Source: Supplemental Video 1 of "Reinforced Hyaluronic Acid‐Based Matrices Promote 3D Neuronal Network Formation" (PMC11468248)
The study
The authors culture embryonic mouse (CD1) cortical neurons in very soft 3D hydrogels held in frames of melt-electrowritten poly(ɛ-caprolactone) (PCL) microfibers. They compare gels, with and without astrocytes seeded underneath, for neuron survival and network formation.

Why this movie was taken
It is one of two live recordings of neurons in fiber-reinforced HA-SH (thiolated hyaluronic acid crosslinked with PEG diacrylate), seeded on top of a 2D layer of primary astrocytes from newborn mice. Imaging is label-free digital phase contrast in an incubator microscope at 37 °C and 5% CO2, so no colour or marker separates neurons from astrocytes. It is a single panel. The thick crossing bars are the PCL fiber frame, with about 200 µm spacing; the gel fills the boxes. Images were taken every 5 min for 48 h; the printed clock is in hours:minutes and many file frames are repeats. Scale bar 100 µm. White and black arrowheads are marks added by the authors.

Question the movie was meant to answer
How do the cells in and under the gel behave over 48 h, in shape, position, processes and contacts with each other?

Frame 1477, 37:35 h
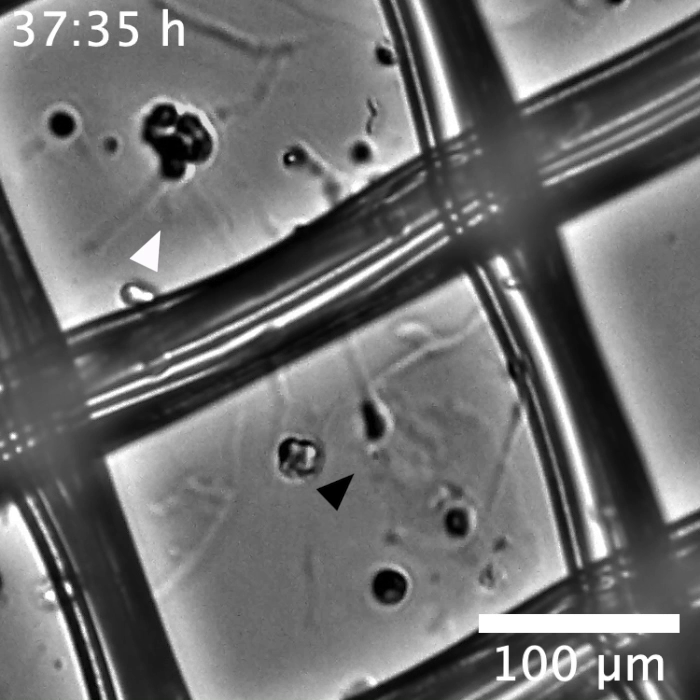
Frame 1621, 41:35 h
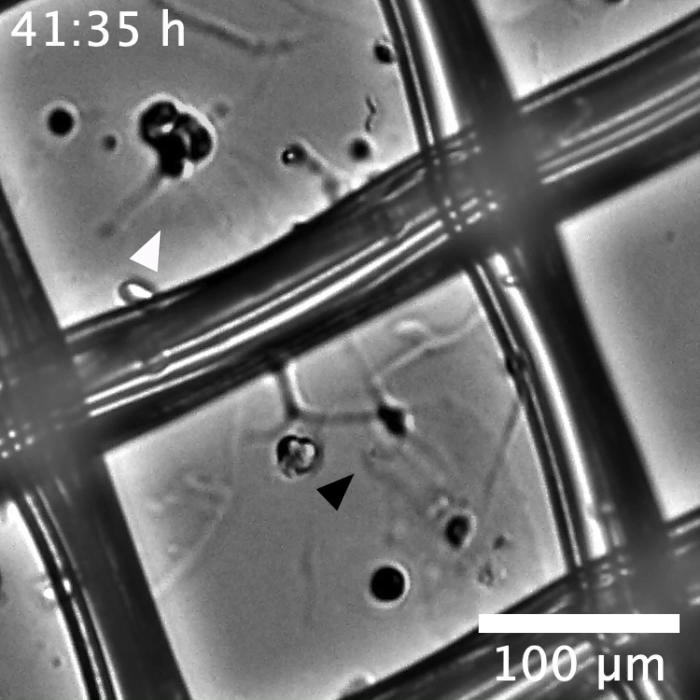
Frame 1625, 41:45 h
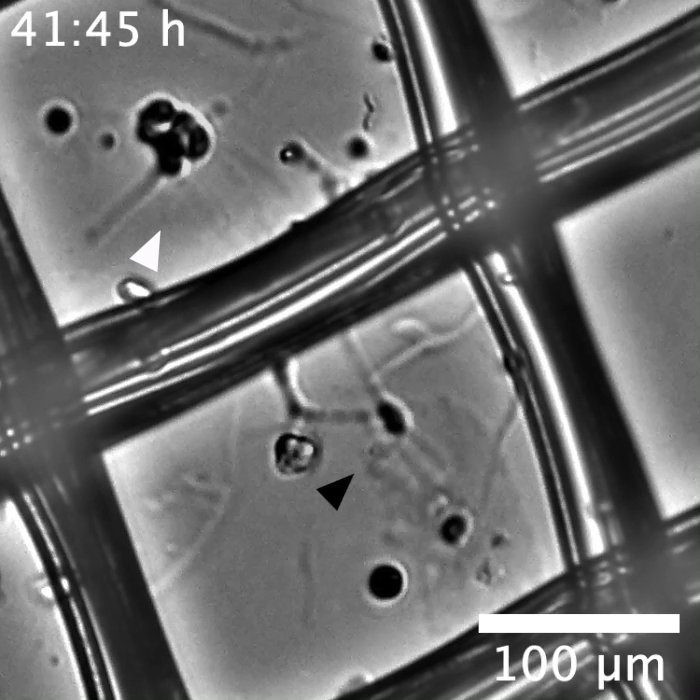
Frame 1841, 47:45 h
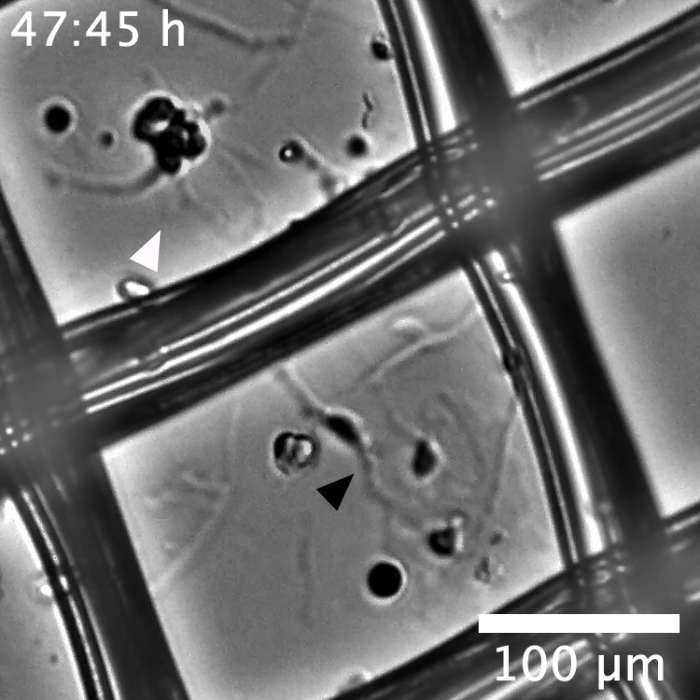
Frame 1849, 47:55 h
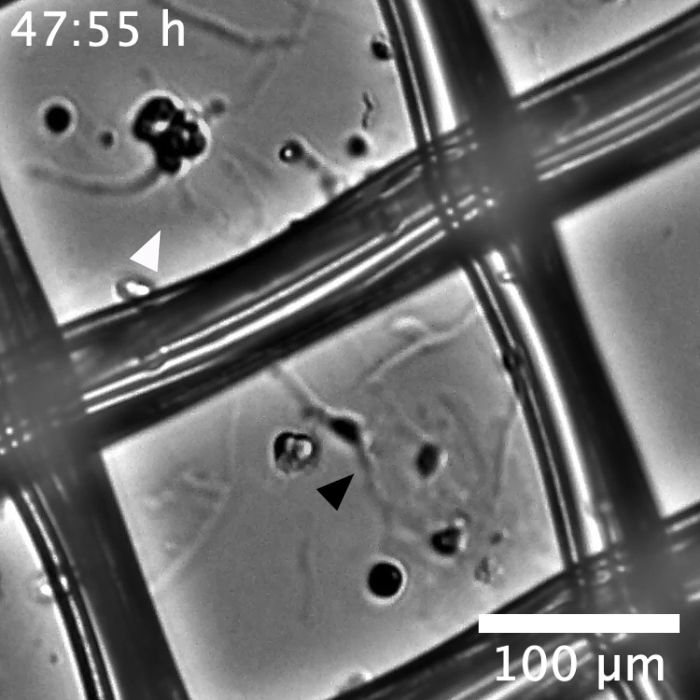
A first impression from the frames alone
The entering cell body becomes two-lobed and then a single spindle again, resembling swelling-led nuclear translocation. Frames: the dark body is elongated with a narrow part at 43:50, shows two dark lobes joined by a waist at 46:35, and is one spindle at 47:45 while moving deeper. Established knowledge: migrating neurons, notably cortical interneurons, often form a cytoplasmic swelling ahead of the nucleus, and the nucleus then jumps into it. Inference: the front lobe could be such a swelling, which would favour a neuronal identity. A nucleus squeezed by the gel, a fold in the body, overlap of two cells or an aborted division are alternatives.

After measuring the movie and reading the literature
Cell bulges forward, then its body catches up
One cell entering the soft gel formed a second bulge ahead of its body, slid forward with both parts, and then became a single spindle as the rear part caught up, which resembles how young neurons are known to move, although no label shows where the nucleus was or what kind of cell it is.

The key tests of mechanism cannot be run: no label shows the nucleus, the centrosome or the cell type. What follows rests on one clear episode in one cell.

The two-lobed stage itself is real. The second cell to enter the lower right box is one elongated body until about 46:10, has two dark lobes joined by a waist from 46:15 to 46:55, and is a single spindle by 47:25. The waist deepens to 0.52-0.56, and drift is about a pixel or less. Two neighbouring living cells never exceed 0.20, but a round inert cell reaches 0.54, so a dip in darkness alone proves little.

The order of events says more. The front extended while the rear edge sat still from 45:10 to 46:15, and the waist opened before the rear edge then moved about 15.5 µm. The first reader's second refutation, that the waist does not precede rear movement, therefore fails. A closer look corrects the simple picture, though. Until f1813 both lobes and the waist slid forward together by about 10 µm; only then did the rear close the gap, reaching 16.6 µm while the front fell back slightly. Through the clear two-lobed frames the rear lobe kept or slightly gained area and the front shrank, at all four thresholds tested. A fixed pore in the gel should hold the waist still and pass material forward, so that form of squeezing is unlikely. A nucleus pinched by the cell's own skeleton, or stretch and recoil of any process-bearing cell, remains possible.

The nearest known result is in labelled mouse interneurons, where a swelling forms in the leading process and the cell body moves into it, over 14.87 µm on average. The distance is similar, but the bulge here lasts about 50 min against 11 min, and only one of this cell's two advances had a clear swelling. In Video 2 one cell leaving a fiber looks similar by eye, but two attempts to segment it failed, so it is not counted. A review calls such swellings unique to migrating neurons, excitatory ones included, so even a true swelling would not identify an interneuron.

The source paper uses the videos for neurite growth and neuron-astrocyte contact; its HA-SH text, supplement and Figures 4 to 8 do not show this step. It is best filed as a slow, single, probable example of a known movement in a new setting. A nuclear and centrosome label with a neuronal reporter would settle it.

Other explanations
1. Passive stretch and recoil of a process-bearing cell of any type (glia included), about 0.25. For: the body lengthened before the waist formed, both lobes slid together, the front fell back about 2 µm at the end, astrocytes are present. Against: the rear lobe moved as a compact unit and kept its area.
2. A nucleus squeezed into an hourglass, about 0.2. Against a fixed pore: the waist moved about 10 µm with both lobes by f1813, and material did not pass from rear to front; the gel is soft, storage modulus about 95 Pa. For: hourglass nuclei are known in non-neuronal cells, and a nucleus pinched by the cell's own cytoskeleton could carry its waist along, which these data cannot exclude.
3. Overlap of two cells, a fold or tilt out of focus, or an aborted division, about 0.05 together. Against: no second body enters or leaves, the lobes share one axis and rejoin, no rounding precedes. A tilt cannot be fully excluded in one focal plane.

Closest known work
PMC7642122 (passages opened), nearest: in live MGE interneurons a cycle starts with a swelling in the leading process and ends with the cell body moving into it. Same: order, about 15 µm displacement, branched leading process. Differs: labelled cells in confocal, swelling about 11 min, no hyaluronic acid gel. Left as new: only the setting (one cell in this gel) and the slower time course.
PMC5532600 (passages opened): review; dilation, nuclear elongation and nuclear movement in sequence in migrating neurons; dilation not seen in non-neuronal migrating cells; hourglass nuclei common elsewhere.
PMC2440755 (passages opened): saltatory steps of embryonic mouse cortical neurons on fiber fascicles, 2.4-5.3 min per step, much faster than here; no gel.
PMC4522564, PMC10695954 (not opened; search text only): centrosome and nuclear movement in interneurons.

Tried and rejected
- Claim that the front was held still while only the rear moved: rejected. Both lobes moved about 10 µm together before the rear caught up.
- Two-peak picking mis-set f1797 and f1801, and the waist search mis-set f1785.
- Waist depth as a specific detector: rejected, the round inert cell gives up to 0.54.
- Rear-edge values after f1829 were not used because the mask joins the trailing process.
- Cell 1's entry (f1073-1105) has no clear second lobe; not counted.
- Video 2: two segmentation attempts failed on the relevant step; later two-lobe scores at f1609-1745 come from a curled, nearly stationary body.
- Repeated cycles in cell 2 from 42:30: only one clear swelling.
- Searches for the same event in hyaluronic acid or other soft gels gave no match.

